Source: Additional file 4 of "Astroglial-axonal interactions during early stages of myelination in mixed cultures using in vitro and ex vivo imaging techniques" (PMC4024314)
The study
The authors grow neurospheres (clusters of neural stem/progenitor cells) from mouse striatum, label them with GFP, and follow the glial cells derived from them by time-lapse imaging in myelinating cultures, in spinal cord explants and in living mice.

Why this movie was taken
It is the live-animal part of the work. Neurospheres expressing cytoplasmic GFP (from beta-actin GFP transgenic mice) were injected into the dorsal spinal cord of a shiverer mouse, a myelin-deficient mutant. Nine days later the cord was exposed by laminectomy and imaged by multiphoton microscopy in the anaesthetised mouse. Green is GFP, which marks transplanted donor cells only; host tissue is unlabelled, and no cell-type marker is shown. Single panel, 165 frames; the frame interval and total duration are not stated beyond a short time frame. Scale bar 50 µm.

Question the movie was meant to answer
Can transplanted GFP-labelled cells be imaged over time in the spinal cord of a living mouse, and what do their shape, position and fluorescence do during the recording?

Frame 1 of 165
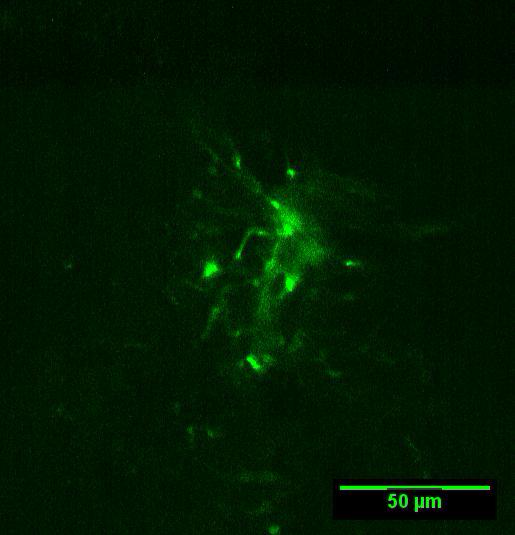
Cells from a striatal neurosphere have survived nine days in the dorsal spinal cord of a living shiverer mouse and are still making GFP. Neurospheres contain neural stem and progenitor cells that can become astrocytes, oligodendrocytes or some neurons. Shiverer lacks functional myelin basic protein, so its axons have little compact myelin, leaving targets that donor oligodendrocytes could in principle wrap. Those axons, along with host glia and vessels, surround the graft unseen.

Cytoplasmic GFP fills donor somata and processes, and here it shows a loose group of branched profiles. A broad, diffuse central region, probably one or more cell bodies partly out of the focal plane, sends a process obliquely away and a thinner one that bends sharply and ends in a bright tip, roughly 15–20 µm long. Compact bright bodies nearby could be small somata, process swellings or processes cut in cross-section; fainter streaks around them are probably processes dipping through the optical section. This branching fits young glia, but without a lineage marker I cannot tell astrocytes from oligodendrocyte progenitors.

The recording will test whether these cells extend, retract or move, or whether breathing and pulse merely shift the cord through focus. One frame shows engraftment and elaborated shape, not motility.

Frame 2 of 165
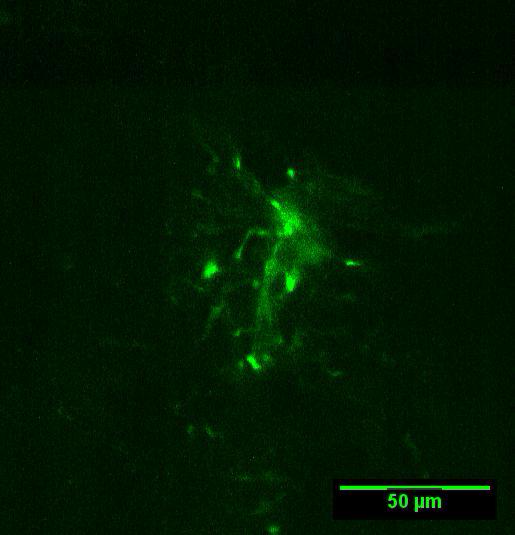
The donor cells hold their arrangement over this interval, with no clear extension, retraction or migration. The bent process keeps its angle and length, and the compact GFP-filled bodies around it keep their spacing, so the host cord is holding the graft nearly still sideways.

What differs is how much of each cell lies in the optical section. The broad process running down from the central region is now more continuous, and a short side branch is clearer near its far end, while the start of the oblique process and some peripheral streaks have faded. Because cytoplasmic GFP diffuses freely, its local brightness mostly follows how much cytoplasm is in focus. Mixed gains and losses at fixed positions therefore suggest a slightly different depth through the same arbor rather than growth. Two frames cannot tell whether the focus was stepped or the cord moved with breathing or pulse. The side branch was already faintly present as a spot, so I would not call it new.

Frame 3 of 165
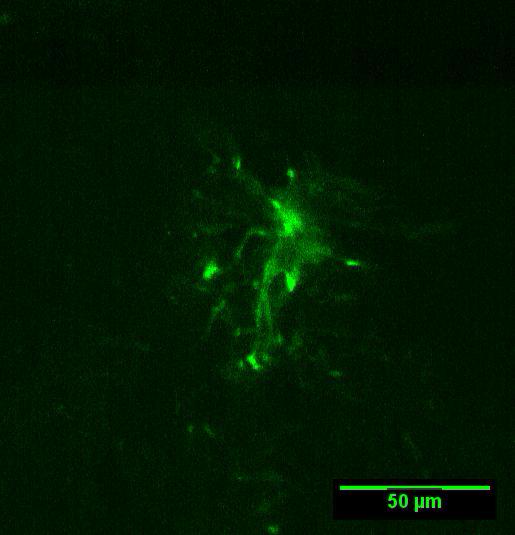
The donor cells are still anchored in the host cord, and their shape is becoming clearer rather than changing. The broad descending process now resolves into two slender strands that run side by side and diverge toward its far end. This is probably one process that forks, or two neighbouring processes, brought into focus; splitting a process within one interval is less likely, because both strands follow the path already filled with GFP.

The compact body just below the central region now joins it through a tapering neck. That makes it more likely a thick process or swelling dipping through the section than the separate small soma I allowed for earlier.

The bent process has dimmed, especially at its tip, and its bend looks rounder, while the distal side branch has faded to a spot. With neighbouring landmarks fixed, a further step in the sampled depth explains these mixed changes better than retraction, although a small flexing of the bent process remains possible.

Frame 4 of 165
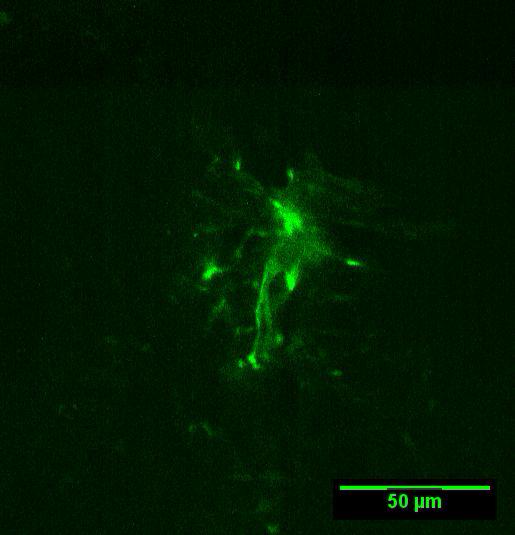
The donor cell stays in place, and more of its continuous architecture is coming into the optical section. One of the two descending strands is now a sharp, unbroken process reaching the bright cluster at its far end, so at least part of that cluster is probably this process's expanded or branched tip, not a separate small cell. An astrocyte endfoot or an exploratory progenitor tip could look like this, but neither vessels nor axons are labelled to show what it touches.

The broad region between the strands and the upper bright mass looks like a dim, tapering soma or thick process base. Its side corner points along a faint thread toward an elongated bright segment, probably another process crossing focus.

The bent process has dimmed again without its path shortening. Its fading and the strands' sharpening have now continued in one direction for three intervals, so the optical section is moving steadily through the arbor. A stepped focus fits this better than the irregular rocking of breathing or pulse, and a steady drift of the cord could look the same so far. I see no clear growth or migration.

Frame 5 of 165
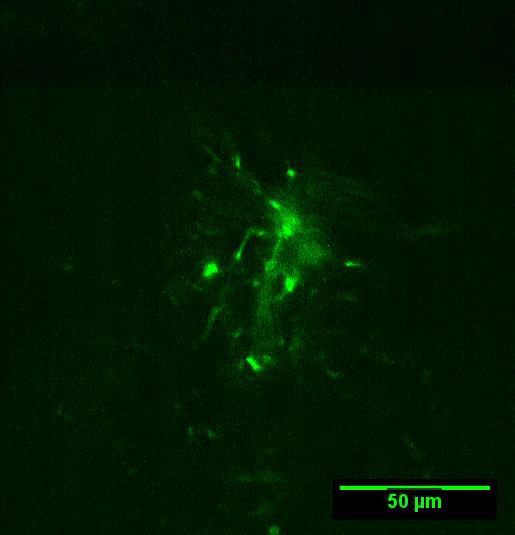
The donor cell has kept its shape, and the bent process shows this best: after dimming over three intervals it is sharp again, with the same bend, bright tip and root. A process that had retracted or flexed would be unlikely to regain exactly that path so quickly. The whole graft now looks almost as it did in the first frame, so the optical section has returned to its starting depth in a single jump after moving away gradually. That abrupt reset fits a focal series starting again better than slow drift or free-running breathing or pulse, although one repeat is thin evidence.

The descending strands have meanwhile blurred into a faint band, leaving their bright distal end isolated but in place, so I read this as lost focus, not a severed process. The plane now shows a thin strand linking the upper bright mass to the top of that band, and a short tail leaving the compact body below the centre. That body is therefore probably a swelling or bend along a process rather than its end.

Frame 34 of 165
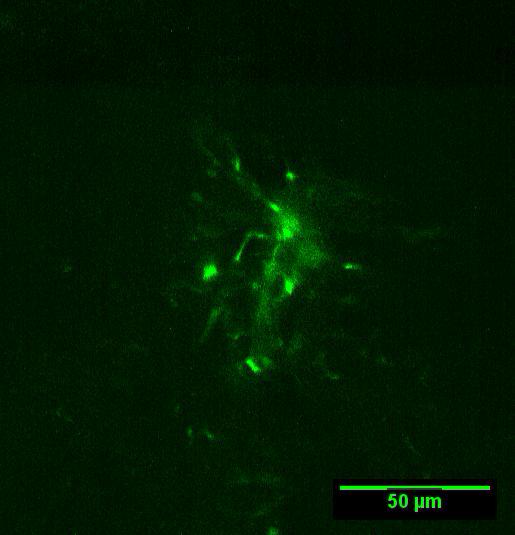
The donor cell has kept its architecture over this longer interval. The bent process has the same corner, reach and root, and the twin strands have repeatedly returned along the same path to the bright distal cluster. The GFP-filled landmarks share a sideways offset of about 1 µm, so the cord has shifted slightly as a whole rather than any cell migrating. The retained GFP and the absence of beading or fragmentation argue against membrane rupture or gross degeneration.

The bent process and the strands sharpen alternately, so they lie at different depths in what is probably one three-dimensional arbor.

The four-frame sequence has recurred without missing a beat, resetting abruptly each time, which suits repeated sampling of successive focal planes; breathing or pulse would need exact synchrony to do this. Beneath it the cord is also drifting slowly in depth: this second step of the cycle now shows nearly the view that the first step gave at the start. Fine-tip remodelling below this resolution could still be occurring, and the donor cell's lineage remains unknown.

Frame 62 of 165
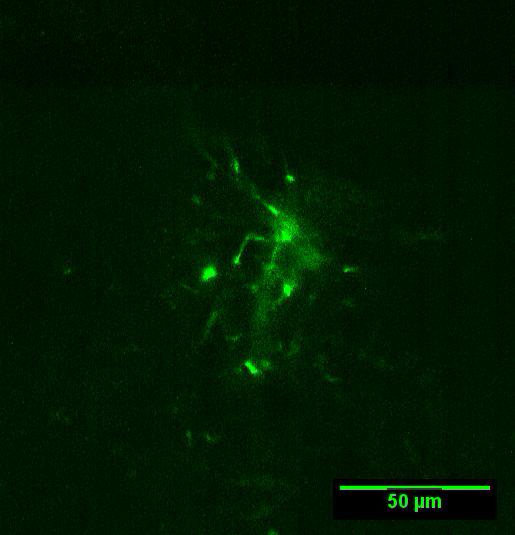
The donor cell keeps its arbor through this interval, with no lasting outgrowth, retraction or migration. At the same point in the cycle, the bent process has the same corner and reach. The distal cluster, isolated bright body and upper landmarks have all moved about 1 µm the same way, so the host cord is probably settling and carrying the graft with it.

The slightly fainter strands and the clearer tail on the compact body fit a small axial offset, since each returns at other depths. A faint thread now rises from the small bright body above the cell, making that body more likely a swelling or cut along a thin process than a separate soma.

The cycle passes gradually from the bent process to the strands and then resets abruptly, which favours stepped focal planes over breathing. GFP persists without beading, so the cells appear intact; any slight dimming could be focus or bleaching.

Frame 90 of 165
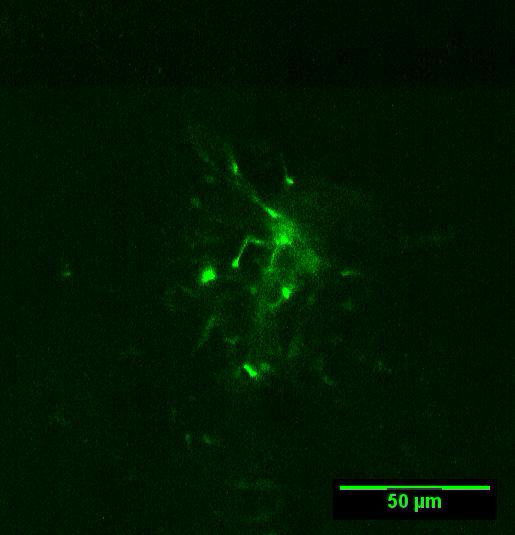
The donor cell keeps the same arbor over these further cycles, with no lasting growth, retraction or migration. The bent process keeps its corner, length and bulbous tip, while that tip, the isolated bright body and the distal cluster have all shifted together by roughly another 1 µm. The graft is therefore probably being carried by the host cord as it settles, since cells migrating independently would change their spacing.

At the matched point in the cycle, the oblique process is more continuous and the compact body's tail is clearer, curving toward the dim descending band, while the strands are fainter. The earlier appearance still returns one step later in the cycle, so slow axial drift of the cord explains this better than remodelling. The visible tail strengthens my reading of the compact body as a swelling or bend along a process.

The brightest GFP-filled structures have not obviously faded, arguing against substantial bleaching or leakage of cytoplasm. Slow or submicron remodelling remains possible.

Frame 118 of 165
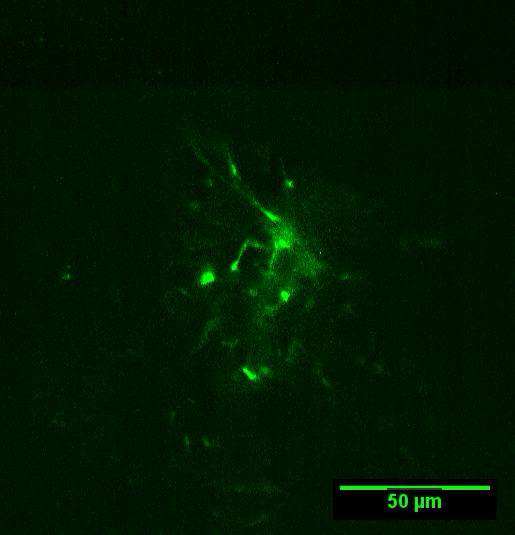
The donor cells keep their shape and spacing while the host cord continues to carry the graft, with no outgrowth, retraction or migration. The bent process, the isolated bright body beside it and the distal cluster have moved together by about another 1 µm in the same direction, as expected of settling tissue.

The cord also appears to be drifting in depth. The tail of the compact body and the short segment beside the cell have faded at this phase but reappear one or two steps later in the cycle, so neither has been withdrawn. The bent process now stays visible throughout the cycle, whereas the descending strands reach only a broad, blurred band, so the sampled depths have probably shifted toward the bent process.

This depth also shows the oblique process continuing toward two diverging faint branches. Their paths were already faintly filled, so this is probably existing arbor rather than new branching. GFP remains bright without beading, suggesting intact cells.

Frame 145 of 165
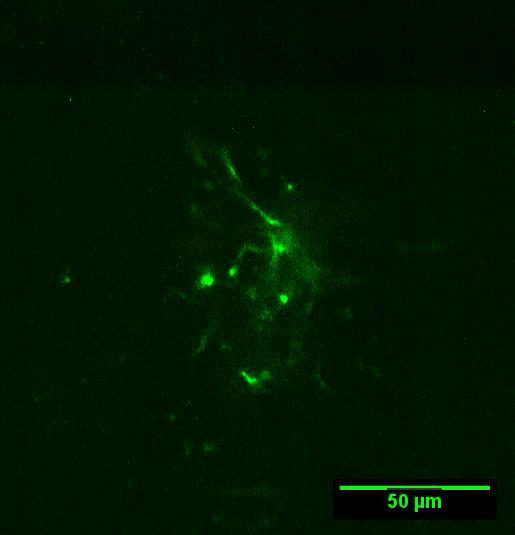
The donor arbor is intact while the host cord keeps drifting through the sampled depths, so the changes of shape in this interval show tissue movement rather than remodelling. Here the bent process looks interrupted, with a dim limb and an apparently detached bulbous tip. In the frame just before, which ends the previous focal cycle, it is continuous with the same corner and reach, so its cytoplasm has not been severed or withdrawn. The compact body's missing tail likewise returns at later steps.

The bent process was sharpest at the start of each cycle early in the recording and is now sharpest near the end, and the twin strands no longer resolve. This is a sustained axial drift beyond what focal stepping alone would produce, and it has quickened slightly. Its cause could be cord settling or swelling after surgery, or instrument drift. The landmarks have also moved sideways together by about 1.3 µm.

GFP signal has begun to fall as well. Views at equivalent depth are now about a fifth dimmer than at the start of this interval, so depth alone does not explain the loss. The brightest bodies hardly show it, probably because they sit near the display's ceiling. I see no beading.

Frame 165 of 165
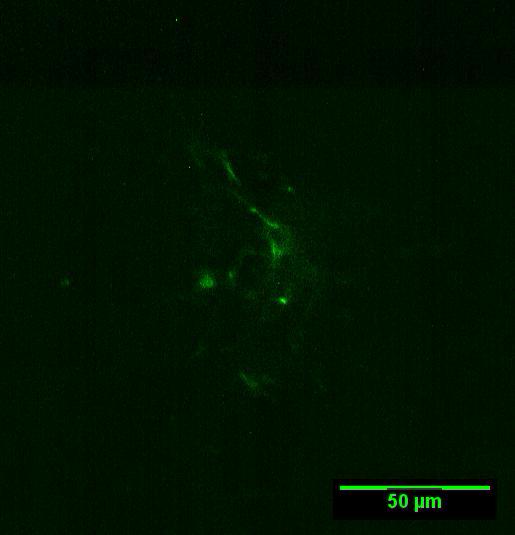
The donor cells keep their arbor to the end, but their GFP signal falls steeply across the graft. The isolated body, distal cluster, cell body region and bent process are all dimmer, no step of the last full cycle restores their brightness, and views at equivalent depth keep well under two-thirds of the brightness they had when the previous interval ended. Neither focal stepping nor the cord's axial drift accounts for that by itself.

Rupture would drain cytoplasmic GFP from individual cells, so this shared loss is more likely optical. Photobleaching is possible, but it usually slows with time, whereas this loss quickens after a long stable stretch. The faint background in tissue without donor cells also sinks over the same frames, which favours less light reaching or leaving the exposed cord, for instance through clouding, bleeding or a failing fluid layer under the objective. Tissue acidification could quench GFP, but nothing here tests that.

The bent process nearly disappears here, yet the frame before, at the end of the previous focal cycle, shows it with the same corner and reach, so it has not retracted. The landmarks shift together by under 1 µm, and I see no fragmentation. Overall, the movie shows that grafted cells can be followed in living cord, without resolvable migration or remodelling; their lineage and contact with axons remain unknown.

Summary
Donor cells derived from neurospheres remained as a GFP-filled, branched arbor in the living shiverer cord, nine days after injection. Their processes span several depths: the bent process was sharp in frame 1, and the twin strands toward the distal cluster in frame 4. This four-frame sequence repeated without slipping and reset abruptly each time, almost certainly because focal planes were stepped.

Two slower movements carried the whole graft. Landmarks shifted sideways together by about 6 µm by frame 165, and the cord drifted in depth by nearly one focal step per 28 frames, faster after about frame 118. The view that opened the cycle at the start had moved to its last step by about frame 100. The step size is not given, so this drift cannot be put in micrometres. Cord settling or instrument drift could cause both.

Compared at equivalent depth, the arbor looked nearly the same and kept about 94% of its brightness to about frame 100. Earlier fading of single structures, including the strands and the compact body in the kymograph, was therefore mostly depth drift and movement off the sampled line. From about frame 125 the whole graft dimmed, to less than half by frame 161. Real durations are unknown.

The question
Yes, partly. Transplanted GFP-expressing cells can be followed in a living cord: the same processes and bodies are recognisable in frames 1, 34 and 118, and some remain in frame 165. Shape was stable at this resolution, with no convincing outgrowth, retraction or beading. Position changed mainly as a shared drift. Spacings changed by a micrometre or so at the same step of the cycle, but mostly returned when equivalent depths were compared to about frame 100, as expected of sloping processes cut at new depths rather than migrating cells.

Fluorescence varied with each focal cycle, stayed nearly steady at equivalent depth for roughly the first three-quarters, then fell at an increasing rate. Background without donor cells sank in the same late frames, so poorer light delivery or collection is the leading guess; bleaching is not excluded. Lineage, axonal contact, submicron remodelling and actual speeds remain unanswered.

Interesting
1. The twin strands share a bright terminal cluster (frame 4). This could be an astrocyte endfoot on a vessel or a progenitor's branched tip. Confidence is low, since no partner is labelled. Intravascular dextran during imaging, then GFAP, aquaporin-4, Olig2 and NG2 staining of the same cell, would test it.

2. The bent process keeps its sharp corner and bulbous tip wherever its depth is sampled, and its corner and reach are still visible in frame 164. It may be held by an axon, vessel or matrix, or be a paused tip. I am fairly confident it persists, but not why. Labelled host axons and imaging over hours would show whether the tip resumes movement; adding a membrane reporter to the donor cells would reveal fine filopodia.

3. GFP is lost late and steeply, while the drift in depth also quickens. Both could follow one physical change, such as cord swelling, bleeding or loss of fluid under the objective; a change in cell physiology is less likely because the surrounding background dims too. Confidence is moderate. A stable second fluorophore, deeper z-stacks, and refocusing with fresh immersion fluid at the end would distinguish these.

